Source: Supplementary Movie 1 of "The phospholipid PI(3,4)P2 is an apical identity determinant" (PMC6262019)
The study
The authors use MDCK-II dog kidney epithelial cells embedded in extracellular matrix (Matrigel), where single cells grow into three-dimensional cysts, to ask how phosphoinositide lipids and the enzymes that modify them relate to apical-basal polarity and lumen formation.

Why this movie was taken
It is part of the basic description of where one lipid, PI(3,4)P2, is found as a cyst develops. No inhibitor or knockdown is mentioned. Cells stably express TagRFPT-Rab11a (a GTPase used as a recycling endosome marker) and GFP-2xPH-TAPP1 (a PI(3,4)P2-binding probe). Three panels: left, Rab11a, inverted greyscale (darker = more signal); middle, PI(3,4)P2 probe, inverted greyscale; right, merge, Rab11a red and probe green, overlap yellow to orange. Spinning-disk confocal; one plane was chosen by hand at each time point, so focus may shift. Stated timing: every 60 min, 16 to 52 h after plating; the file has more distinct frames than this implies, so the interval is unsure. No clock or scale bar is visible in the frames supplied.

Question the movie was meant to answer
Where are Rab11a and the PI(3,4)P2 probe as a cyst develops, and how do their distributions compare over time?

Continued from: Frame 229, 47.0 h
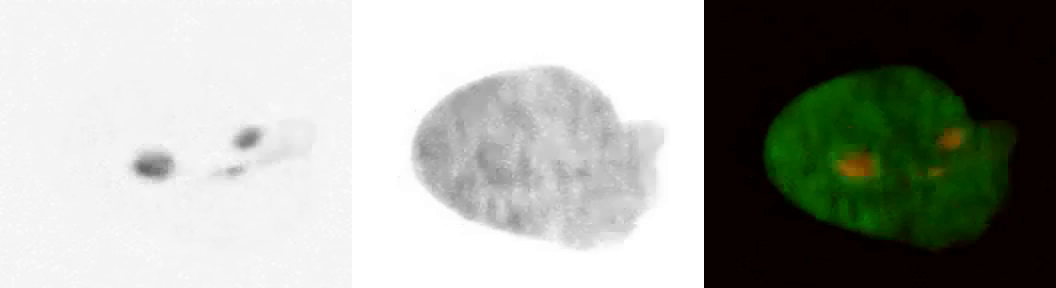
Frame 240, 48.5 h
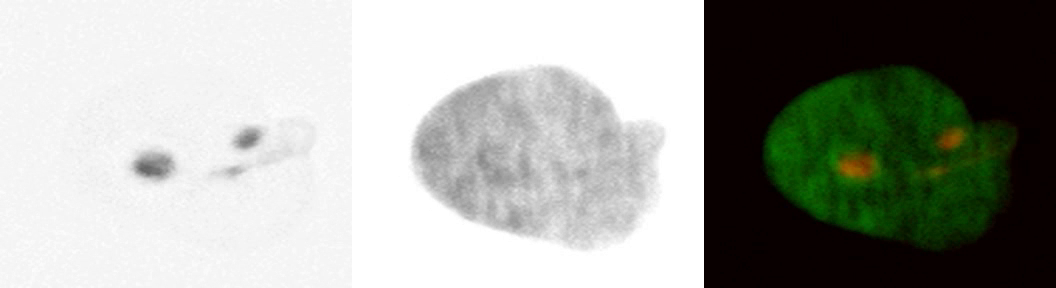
The cells show no real change over this interval: the outline, the Rab11a pools and the PI(3,4)P2 probe pattern all stay in place while only the texture sharpens. This is one recorded time point held, so it says nothing about how long the separate pools last.

The cleaner image does revise the last note: the thin Rab11a streak is not an isolated pool but the inner end of a line that continues outward along the protrusion, whose rounded edge Rab11a also faintly traces. The protrusion is therefore probably part of a bulging cell, with the line marking its contact with the larger neighbour and the smaller Rab11a pool near its base. A membrane bleb or a string of small endosomes remains possible.

PI(3,4)P2 probe is raised to a similar degree, about a third, at the oval Rab11a cluster, the smaller pool and the thickest part of the line, despite their different Rab11a content; farther out along the line it is close to the cytoplasmic level. No shared apical site or open lumen is evident.

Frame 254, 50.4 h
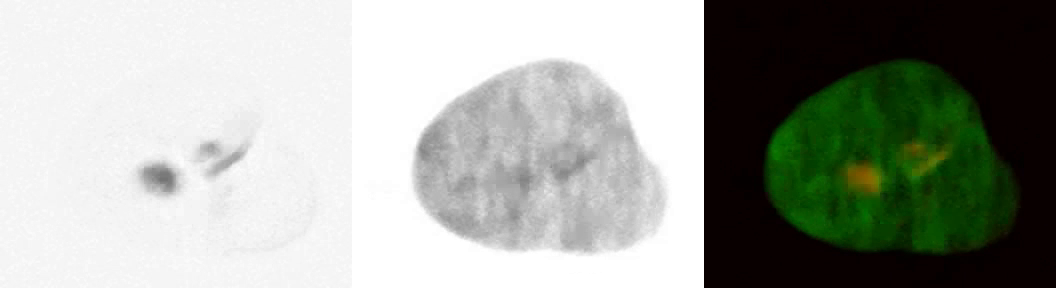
The cells end this interval with Rab11a along what is probably a cell-cell contact, and PI(3,4)P2 enriched there too. First, one dense, lobed Rab11a cluster carries probe about a quarter above its surroundings, while a much paler pool near the matrix-facing edge of a bulging region also carries a visible probe patch. The paler pool lies where illumination cannot be judged, so the two are hard to compare. Faint Rab11a spots and strands between them could be dispersed endosomes or contacts cut obliquely, and the probe is slightly raised along them.

Rab11a then forms a thick bar beside a small pool, with a narrow gap between, while a dense cluster remains apart. PI(3,4)P2 probe is highest along the bar, nearly as high at the pool, and clearly lower at the dense cluster, although that cluster holds the most Rab11a. This is good evidence that lipid does not scale with Rab11a. Nascent apical membrane at the contact, or endosomes lined up against it, would fit.

The whole outline changes in each step, so rotation or a new plane may explain much of this. Compression blurs the gap, and no open lumen is resolved.

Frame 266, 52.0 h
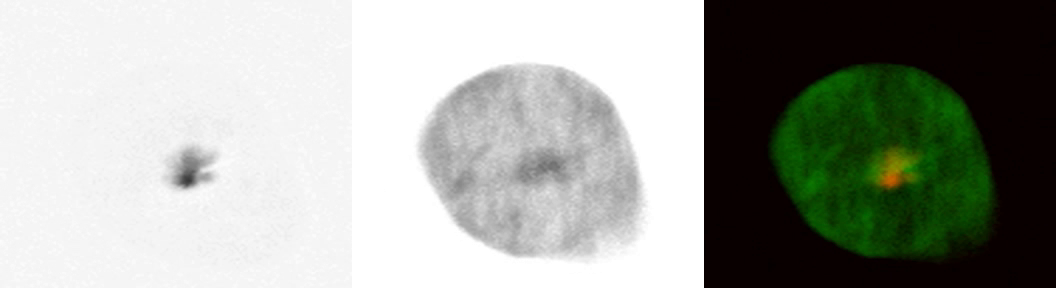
The cells end the movie with their Rab11a endosomes at one compact central site again. Until the final step the pattern is unchanged, one held time point, but its cleaner image shows the Rab11a bar tapering into a curved line toward the periphery and a real gap between bar and pool, which supports a cell-cell contact.

The dense cluster, pool and bar are then replaced by a single cluster with two short prongs flanking a Rab11a-poor cleft. Endosomes delivered to a shared apical site would fit, but the outline rounds up, the bulge disappears and one edge blurs in the same step, so rotation or a new plane is equally possible.

PI(3,4)P2 probe peaks at this site, about 1.4 times its surroundings, and is strongest beside and along one prong, while Rab11a dominates the densest spot and the other prong carries less probe. Lipid on nascent apical membrane beside endosomes would look like this. The cleft contains as much probe as the densest Rab11a spot, so it is not an open, fluid-filled lumen, and none is shown at 52 h. Across the movie, PI(3,4)P2 repeatedly accompanies Rab11a, whether converged or in separate pools, without scaling with it.

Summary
MDCK cells build a cyst by sending apical proteins through Rab11a endosomes to a site where neighbours meet; in other studies, that site becomes the lumen (PMC4822036, PMC13553070). Here a compact body, probably a doublet, grows about 1.6-fold in cross-section into a group of probably at least three cells. Two Rab11a pools at 16 h gather into one central site by about 20.9 h, appear separate again at 25.5 h, at one site in between (about 26 h), separate at 27.4–28.8 h, and together by 30.7 h. Around 34–36.5 h the group is two-lobed and dense Rab11a clusters almost vanish, leaving faint strips at the waist or contact and a slightly higher diffuse signal, perhaps during a division. Rab11a then mostly occupies three or four separate pools, probably one or more per cell, with partial convergence at 43.7 h and one compact central cluster at 52 h. PI(3,4)P2 probe stays largely cytoplasmic but is raised, usually 1.2- to 1.5-fold, at nearly every dense Rab11a site. Its bands and peripheral patches recur at fixed places in the field and are uneven illumination. No open lumen is shown. The file holds only 23 distinct images, each repeated, fewer than hourly imaging from 16 to 52 h would give, so times are nominal; stepwise changes and hand-chosen planes prevent separating endosome movement from rotation or refocusing.

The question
The movie answers this partly. Rab11a is mostly in interior clusters, sometimes along probable contacts; PI(3,4)P2 probe is broad, with local peaks at most of those clusters, including separate pools at 41.8, 43.7 and 48.5 h as well as converged sites at 20.9, 30.7 and 52 h. They differ at the rounded cluster at 16 h, the denser cluster at 19.1 h, the paler cluster at 27.4 h and the paler arm at 43.7 h, where probe is hardly raised, and at 50.4 h, where the bar at a contact has more probe than a denser Rab11a cluster. The lipid therefore usually accompanies Rab11a without matching its abundance. No consistent probe enrichment at the matrix-facing surface is shown. Whether the lipid lies on endosomes or nascent apical membrane is not answered, nor is where either marker goes once a lumen opens. In the companion movie, with a membrane marker, the same probe is about 1.1- to 1.5-fold higher where interior membrane is brightest, and lumens do open as clearly probe-poor spaces, which supports some lipid at apical membrane.

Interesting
First, Rab11a pools differ in PI(3,4)P2: at 27.4 h the compact focus is enriched and the paler pool is not, and at 50.4 h the contact bar exceeds a denser cluster. Pools may differ in maturity or closeness to apical membrane. I am fairly confident of the mismatch, less of its cause. Super-resolution imaging with an apical marker, a cytosolic control and a non-binding TAPP1 mutant would test this.

Second, dense Rab11a nearly disappears at about 34–36.5 h and then returns in more pools than before. In other MDCK cells apical cargo disperses at metaphase and regathers at centrosomes as division ends (PMC13553070), so cells may reset their apical site when they divide. Confidence is low, because no chromosomes are marked and plane changes could mimic this. Full z-stacks with nuclear, membrane and podocalyxin markers would separate these.

Third, faint Rab11a traces part of the matrix-facing edge, for example at 43.7 h. Some Rab11a vesicles may still serve this surface, or apical cargo may be incompletely internalised. Confidence is low to moderate; overexpression or background could contribute. Endogenous tagging, surface podocalyxin staining and TIRF at the matrix contact would test it.

